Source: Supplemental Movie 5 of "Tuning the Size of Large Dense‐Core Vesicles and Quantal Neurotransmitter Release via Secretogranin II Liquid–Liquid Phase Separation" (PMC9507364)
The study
The authors ask what sets the size of large dense-core vesicles in mouse adrenal chromaffin cells, focusing on secretogranin II (SgII), a protein of the vesicle interior. Part of the work examines how purified SgII behaves in solution.

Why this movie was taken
It is a test of the physical nature of the droplets seen when SgII is mixed with calcium. There are no cells in the field: this is purified mouse SgII tagged with mCherry (red), made in HEK293S cells and imaged on a confocal microscope at 25 °C. The protein was first incubated with Ca2+ for 3 min, then 5% 1,6-hexanediol, a reagent widely used to interfere with phase separation, was added. The moment of addition relative to the printed clock is not stated. Protein and calcium concentrations are not given for this movie; related experiments used 10 µM SgII-mCherry and 50 mM CaCl2 at pH 7.5. Single panel; the clock runs from 0 to 377 s, about 1 s per frame. Scale bar 30 µm.

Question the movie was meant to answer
How, if at all, do the SgII-mCherry droplets respond to 1,6-hexanediol over time?

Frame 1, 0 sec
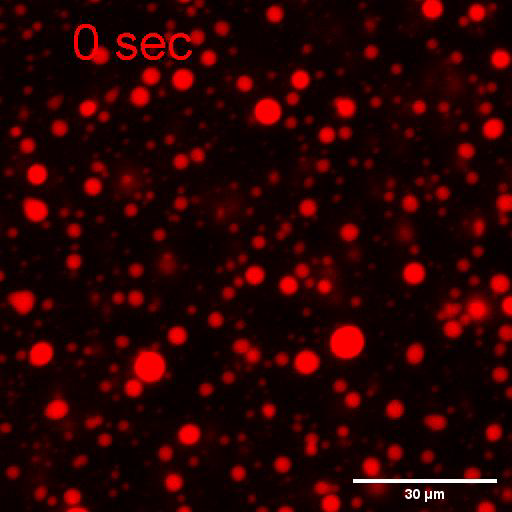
Secretogranin II has condensed with calcium into a dense population of protein-rich droplets. The mCherry tag reports where SgII is: it is concentrated in the droplets, with little signal in the solution between them. Most droplets are round, from about a micrometre or less up to roughly 7 µm across, as expected if surface tension shapes a liquid. A few are lobed or elongated, and some touch; these could be pairs fusing or simply stuck together, which one frame cannot settle. Faint, blurred ones probably lie out of focus, and the largest look saturated, so their brightness cannot rank internal concentration.

In chromaffin cells, granins such as SgII are acidic proteins that bind many calcium ions at low affinity, and they are thought to gather cargo in the calcium-rich trans-Golgi and maturing vesicles. Here, purified protein must do this without membrane or other cargo. Calcium probably bridges or neutralises acidic side chains, letting weak contacts between chains hold the droplets together.

1,6-Hexanediol weakens hydrophobic contacts in particular. Dissolution would argue for reversible, weakly bonded condensates; survival could mean a gel, a solid, or mainly ionic bonding. The droplets are plainly intact now, but whether hexanediol has already reached them is unknown.

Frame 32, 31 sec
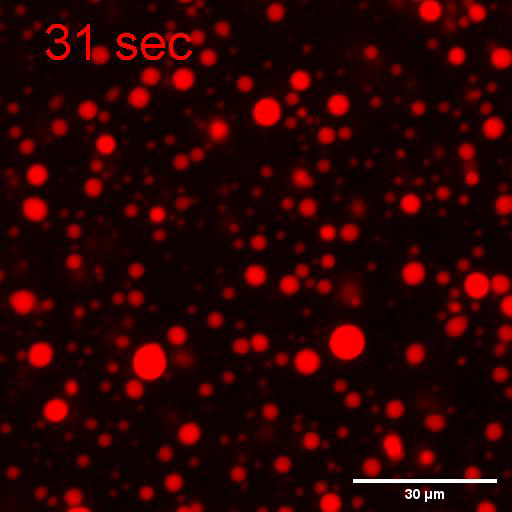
The SgII droplets behave as liquids: they are merging and rounding up, while losing their first SgII-mCherry signal. Several that were lobed or pointed at 0 s, including those along one edge of the field and a two-lobed one near the scale bar, are now close to round. One mid-field droplet gained a side bump by 10 s and was smooth by 16 s, so relaxation takes seconds, with surface tension pulling mobile protein into one sphere. This favours fusion over sticking for many of the earlier irregular shapes, although some close neighbours remain separate. One of the largest droplets is now slightly elongated, probably after absorbing a neighbour.

Other droplets arrive from outside the focal plane: blurred ones drift sideways and sharpen, probably dense condensates settling while most already in focus stay put. These arrivals supply new partners, so larger droplets here need not mean more SgII is condensing.

Settled small droplets have dimmed by roughly a sixth, and the surrounding solution is very slightly brighter. That could be the start of SgII release, but it is small, and hexanediol's arrival time is unknown.

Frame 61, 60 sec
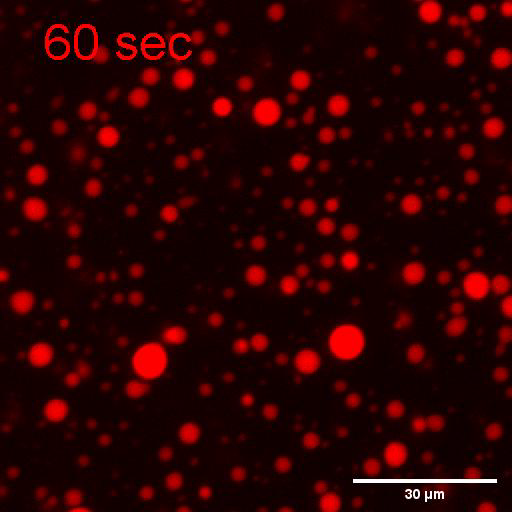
The SgII droplets still flow and coalesce, but they are now plainly losing SgII to the solution. Settled small droplets keep only about 60% of their starting signal, and the solution between droplets, nearly black at 0 s, has become brighter. Bleaching would dim droplets but could not brighten their surroundings, so release of SgII-mCherry is the likelier cause, and hexanediol has probably reached the droplets.

Fusion continues meanwhile. The two-lobed body near the scale bar becomes a sphere about 5 µm across within about 5 to 10 s. The large oval droplet hardly rounds: its length stays about 1.1 times its width throughout. Beside it, a blurred droplet drifts up to a smaller neighbour, which is elongated by 60 s, either in mid-fusion or overlapped.

Fluidity is therefore uneven: a small elongated body in mid-field and an oval one toward the edge also keep their shapes, and several close pairs remain separate. Adhesion to the glass, or local stiffening, could hold them. Droplets continue to arrive and sharpen, and they look brighter than settled ones of similar size.

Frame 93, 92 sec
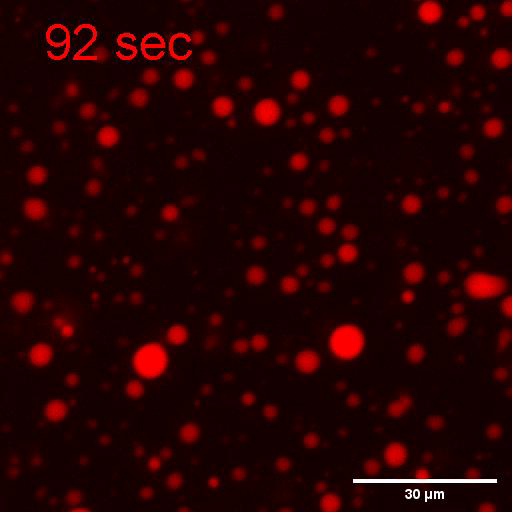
The SgII condensates still fuse while they dissolve. Settled small droplets now hold only about 30% of their starting signal, and the solution between them has brightened further, as expected if SgII-mCherry is passing into it. The fractional loss is speeding up, whereas steady bleaching would remove a constant fraction each second. The smallest droplets have lost most, which fits loss through the surface, since a small droplet has more surface for its volume. The largest are still too bright on the display to judge. Hexanediol weakening the contacts between SgII chains is the simplest cause.

The oval beside a very large droplet becomes two-lobed by 65 s as the blurred arrival presses in, then is round by about 74 s, confirming the suspected fusion. A second irregular body near that large droplet also rounds by 76 s. Near the edge, a big droplet and its long-standing neighbour stay apart until 82 s, form a neck at about 83 s and are still elongated at 92 s. The delay before contact probably reflects a thin film of solution or slow drift, not a solid surface.

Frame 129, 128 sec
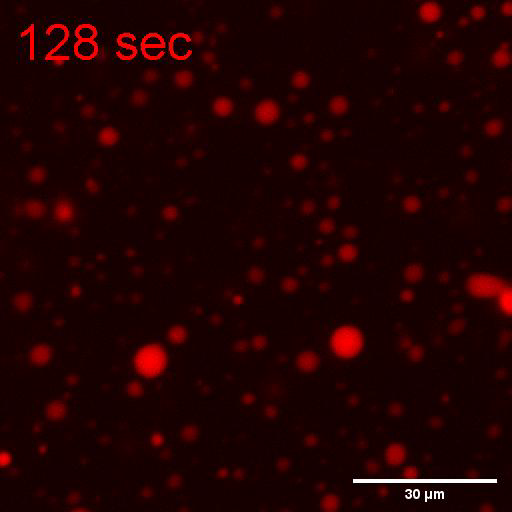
The SgII condensates keep losing protein, and one fused body has largely stopped rounding. The pair near the edge that joined at about 83 s is about 7 by 4.6 µm at half brightness, with its length steady at about 1.5 times its width since about 98 s, although a fused droplet about 5 µm across rounded within 10 s earlier. This weakens my earlier claim that a solid surface is not involved: size alone probably cannot explain the delay. Adhesion to the glass or local gelling, as calcium-bridged contacts mature, could hold the shape. A brighter droplet now touches its end, with no visible fusion yet.

Settled small droplets fall to roughly an eighth of their starting signal, and the two largest leave saturation and look narrower. The solution, which had brightened earlier, now rises only slightly. A large newcomer drifts in, sharpens as it reaches focus, and outshines a settled neighbour of similar size. Droplets in one solution can thus differ in how much signal they have lost. Less light exposure could explain this, but so could a different history: suspended droplets may have met hexanediol later, or settled ones may be flattening on the glass.

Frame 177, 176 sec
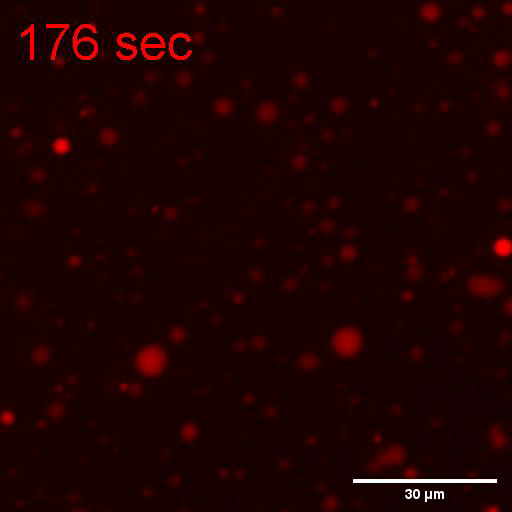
The SgII condensates remain liquid enough to exchange material even as they shrink. Well to the side of the scale bar, a small bright droplet drifts to a dim settled neighbour, which by 160 s is a single sphere about twice as bright as before, and stays so while others dim. This points to real fusion, with brighter SgII-mCherry mixing through the older body. Elsewhere a small droplet passes across one settled neighbour near 150 s and another near 157 s, leaving the first no brighter, so overlap can look like fusion for a few seconds. Other arrivals now give two settled droplets lobed outlines, possibly fusions just beginning.

The oblong body still has not rounded, about 90 s after its parts joined. The bright droplet that touched its end slides across it by 144 s and is clear by about 152 s, so that was overlap at different heights or contact without fusion.

The two largest droplets, no longer saturated, narrow from about 6.1 to 5.5 µm at half brightness. Uniform dimming would leave this width unchanged, so the narrowing supports loss of SgII. Arrivals in focus are still brighter.

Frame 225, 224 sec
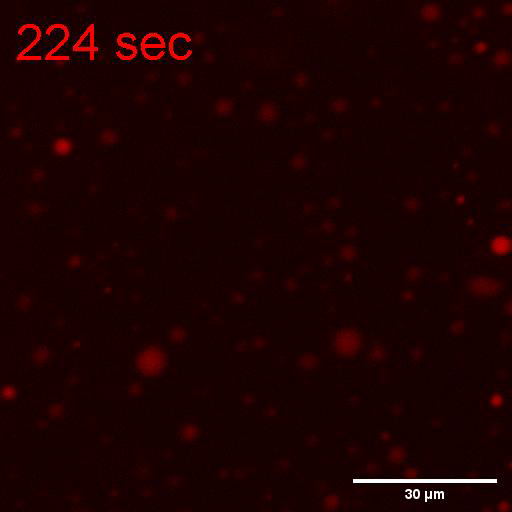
The SgII condensates are still being lost, and this interval shows more transit than fusion. I suggested that two lobed outlines at 176 s might be fusions beginning; that now looks wrong for both. Near the scale bar, the blurred lobe separates by 184 s and drifts to within a couple of micrometres of a very large droplet, leaving a round settled droplet behind. Near the edge, the brighter partner moves steadily away, leaving only a faint body. Both pairs were probably overlapping at different heights.

The oblong body remains unrounded about 140 s after joining, strengthening the case for local pinning or gelling.

Bright arrivals that have stayed in focus now fade too, with little change in width. Settled droplets both dim and narrow: the two largest are near 5 µm at half brightness, and another large one shrinks from 3.9 to about 3.5 µm. Detectable bodies are well under half of those at the start. The solution keeps the extra signal it gained earlier, as expected if released SgII-mCherry stays dispersed. Wholesale dissolution is therefore the better reading, with some bleaching possibly added.

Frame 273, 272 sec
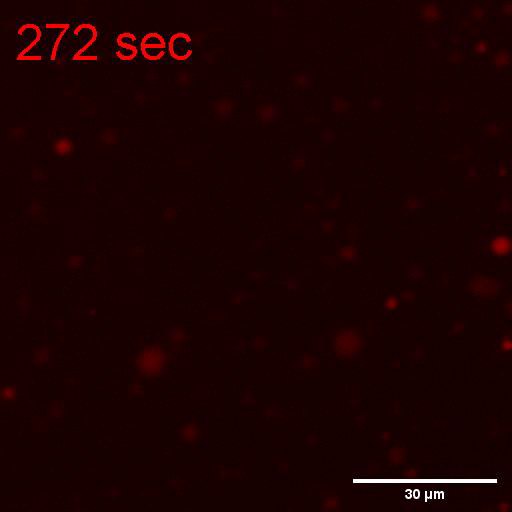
The SgII condensates lose signal steadily, with little fusion. The blurred droplet that had come close to a very large one passes it without merging, sharpens, and stops by about 256 s beside a small settled neighbour. It remains separate and still through 272 s, probably having landed on the glass. Proximity alone therefore does not bring fusion: a film of solution or a difference in height can keep surfaces apart. Nearby, a tiny bright droplet reaches a settled one by about 235 s and overlies it at 240 s. By 248 s only one rounded body is visible, and it later stays brighter than formerly comparable neighbours, so SgII probably still mixes between droplets, although passing overlap is not fully excluded.

The oblong body remains unrounded nearly 190 s after joining, consistent with pinning or gelling.

Settled droplets and in-focus arrivals fade together at roughly 1% per second. The two largest lose about 40% of their signal at nearly constant width, while several smaller ones still narrow slightly. Dimming at constant width could be bleaching, or thinning of droplets flattened on the glass. Many small ones are now gone or barely detectable, and the solution stays as bright as before.

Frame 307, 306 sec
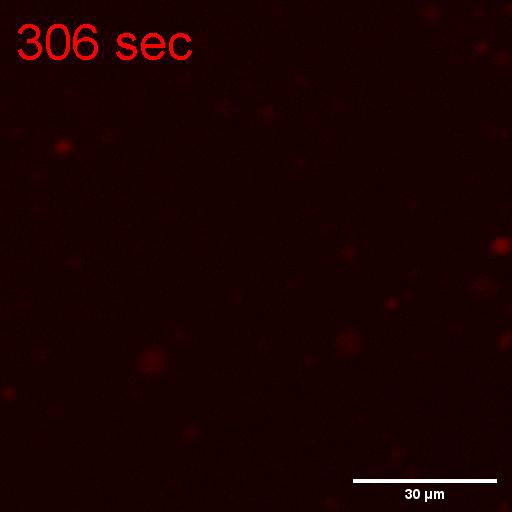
The SgII condensates are now almost stationary and vanish faster. No clear fusion occurs, and the only newcomers in the field interior are tiny specks drifting past the largest droplet near the edge around 280 to 297 s. Most suspended droplets have probably settled or dissolved, so this quiet reflects fewer encounters and does not show that the condensates have hardened. A small droplet cut by the field edge becomes dimmer and elongated, but drift, overlap and fusion cannot be told apart. The recently landed droplet still sits separate from its small neighbour, and the oblong body remains unrounded.

Detectable bodies fall by nearly half in 34 s, leaving about an eighth of the starting number. The fractional loss speeds up again in this interval, toward 2 to 3% per second for the largest droplets. The later arrivals, though still brightest, speed up at the same time. A loss that quickens everywhere at one moment, whatever a droplet's time in the imaged plane, points to something shared, such as hexanediol in the solution. Bleaching at constant illumination would not accelerate, though it may contribute. An untreated control under identical illumination would help separate the two.

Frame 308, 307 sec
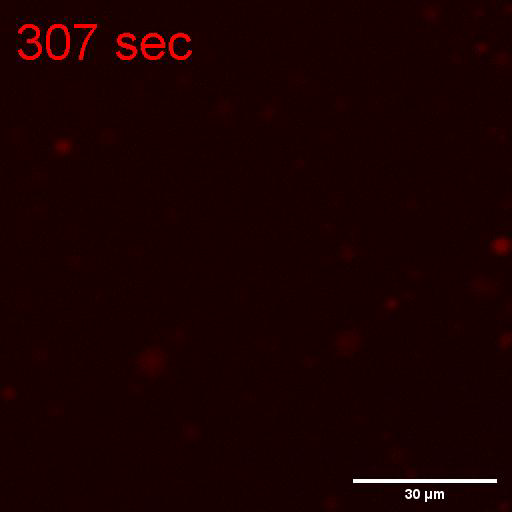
The SgII condensates do not visibly change in this one-second step: the two largest droplets, the oblong body and the recently landed droplet with its small, separate neighbour all keep their places and shapes. The faint differences among small bodies are no larger than compression flicker, so they show neither loss nor arrival of SgII.

About fifty bodies can still be made out, many close to background, compared with around four hundred at the start. Most small droplets have therefore dropped out of detection, while a minority still hold detectable SgII-mCherry. One second is too short to test slow dissolution, or whether the oblong body is pinned or gelled.

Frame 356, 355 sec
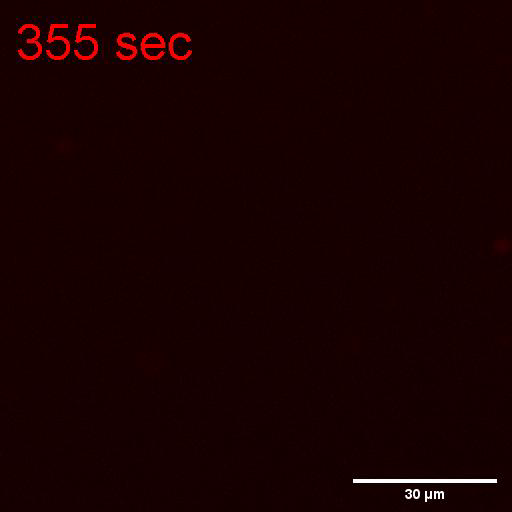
The SgII-mCherry signal now falls almost to background across the field, so the condensates can no longer be said to persist. Detectable bodies drop from about fifty to about twenty by 331 s and fewer than ten by 355 s. The oblong body and the recently landed droplet are nearly undetectable by 355 s, while the two largest survive only as faint patches. Two compact late arrivals, one at the field edge, remain the clearest.

The droplets fade where they sit, without fusing, fragmenting or moving off. Loss is now about 3 to 4% per second for the large settled droplets, the fastest they have shown while measurable. The two largest fade at a nearly constant width of about 5 µm, having narrowed earlier, so thin remnants on the glass may be losing their last protein. Bleaching of thin remnants would look the same. Hexanediol weakening hydrophobic contacts would release SgII that disperses. The solution no longer gains signal and drifts slightly down, as mixing into a larger volume or bleaching of dissolved protein would give.

Gradual dissolution fits the sequence best, but this stretch alone does not prove it.

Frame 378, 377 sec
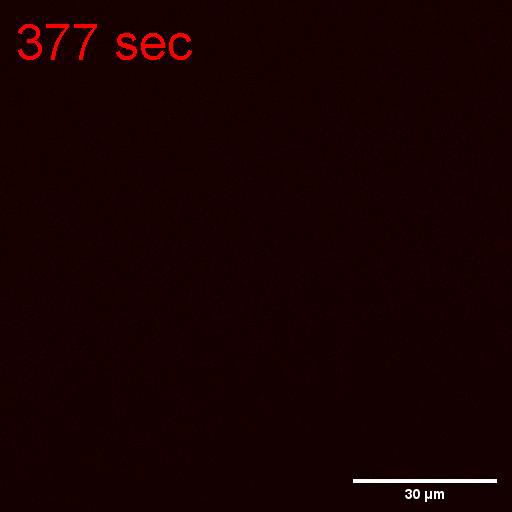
The last detectable SgII-mCherry droplets fade out where they sit, leaving almost no condensate signal by the end of the movie. The remaining large patch is lost by about 366 s, the compact interior body falls to a trace at about the same time, and only a weak remnant at the field edge persists at 377 s. None visibly fuses, fragments or drifts away. The solution does not brighten further, but it remains clearly brighter than at 0 s.

The whole course, with liquid droplets fusing early, then dimming and narrowing while the solution gains signal, is what gradual hexanediol dissolution would give. It also says something about the bonds: in other systems hexanediol dissolves condensates held by hydrophobic contacts but spares charge-driven ones (PMC12084347), so calcium bridging alone probably does not hold SgII together. Bleaching may contribute, since late arrivals stayed brighter than settled neighbours. Unlabelled droplets could remain unseen: transmitted light, or a field not previously illuminated, would show whether SgII has fully dispersed.

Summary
Purified SgII, mixed with calcium, condenses into micrometre-scale droplets without membrane or other cargo. Calcium probably bridges or neutralises its acidic side chains, so that many weak contacts hold the chains together. At 0 s the field is crowded with mostly round droplets up to about 7 µm across. Until about 90 s the droplets behave as liquids: suspended ones arrive and settle, and touching pairs merge and round up, some within 5 to 10 s. One pair that joined at about 83 s stays oblong until it fades. After about 176 s few droplets meet, and clear fusion becomes rare.

SgII-mCherry leaves the droplets from the first minute. Settled small droplets keep about 60% of their signal at 60 s, 30% at 92 s and an eighth at 128 s, the smallest losing it fastest. Over the same time the solution between droplets brightens, nearly doubling on the display scale by about 100 s, then stays high. Large droplets dim and narrow, the two largest from about 6 µm at half brightness (128 s) to about 5 µm (224 s). About 400 detectable bodies become about 50 by 306 s and one weak trace at 377 s.

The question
SgII-mCherry droplets dissolve gradually in hexanediol, losing almost all signal over about six minutes (compare 0, 92, 224, 306 and 377 s). Three things support release of protein over bleaching alone: the solution brightens as droplets dim, the large droplets narrow, and the fractional loss speeds up instead of staying constant. In the same study's untreated fusion movie, settled droplets kept about 95% of their signal for over 200 s and the solution did not brighten, although matching illumination is not stated. Where SgIII dissolves such droplets within about 10 s in another movie, the solution also brightens. Some bleaching remains possible, because late arrivals are brighter than settled neighbours. The addition time is unknown, so no delay can be measured. Hexanediol largely spares charge-driven condensates in other systems (PMC12084347), so hydrophobic contacts probably add to calcium bridging here.

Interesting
1. The oblong body, still unrounded at 224 s, was made by droplets that joined, although a fused droplet about 5 µm across rounded within about 10 s. Calcium-bridged SgII may gel with age, or glass may pin it. The shape is certain, the cause is not. Yet this body fades like its neighbours, so any gel is still sensitive to hexanediol or bleaching. Photobleaching recovery at different ages, on passivated glass, would test this.

2. Some droplets pass or rest close together without merging (224 to 272 s), while others fuse quickly. Surface charge or a film of solution could delay fusion, but height differences explain some cases. I am moderately unsure. Optical tweezers with varied calcium, plus z-stacks, would test it. If real, it could bear on how granin condensates grow before vesicles form.

3. A dim settled droplet roughly doubled in brightness after a small bright one reached it (by 160 s) and stayed a single sphere, suggesting that SgII mixes inside droplets even while they dissolve. I am fairly confident, though overlap could mimic it. Fusing droplets carrying two different fluorophores would measure mixing.

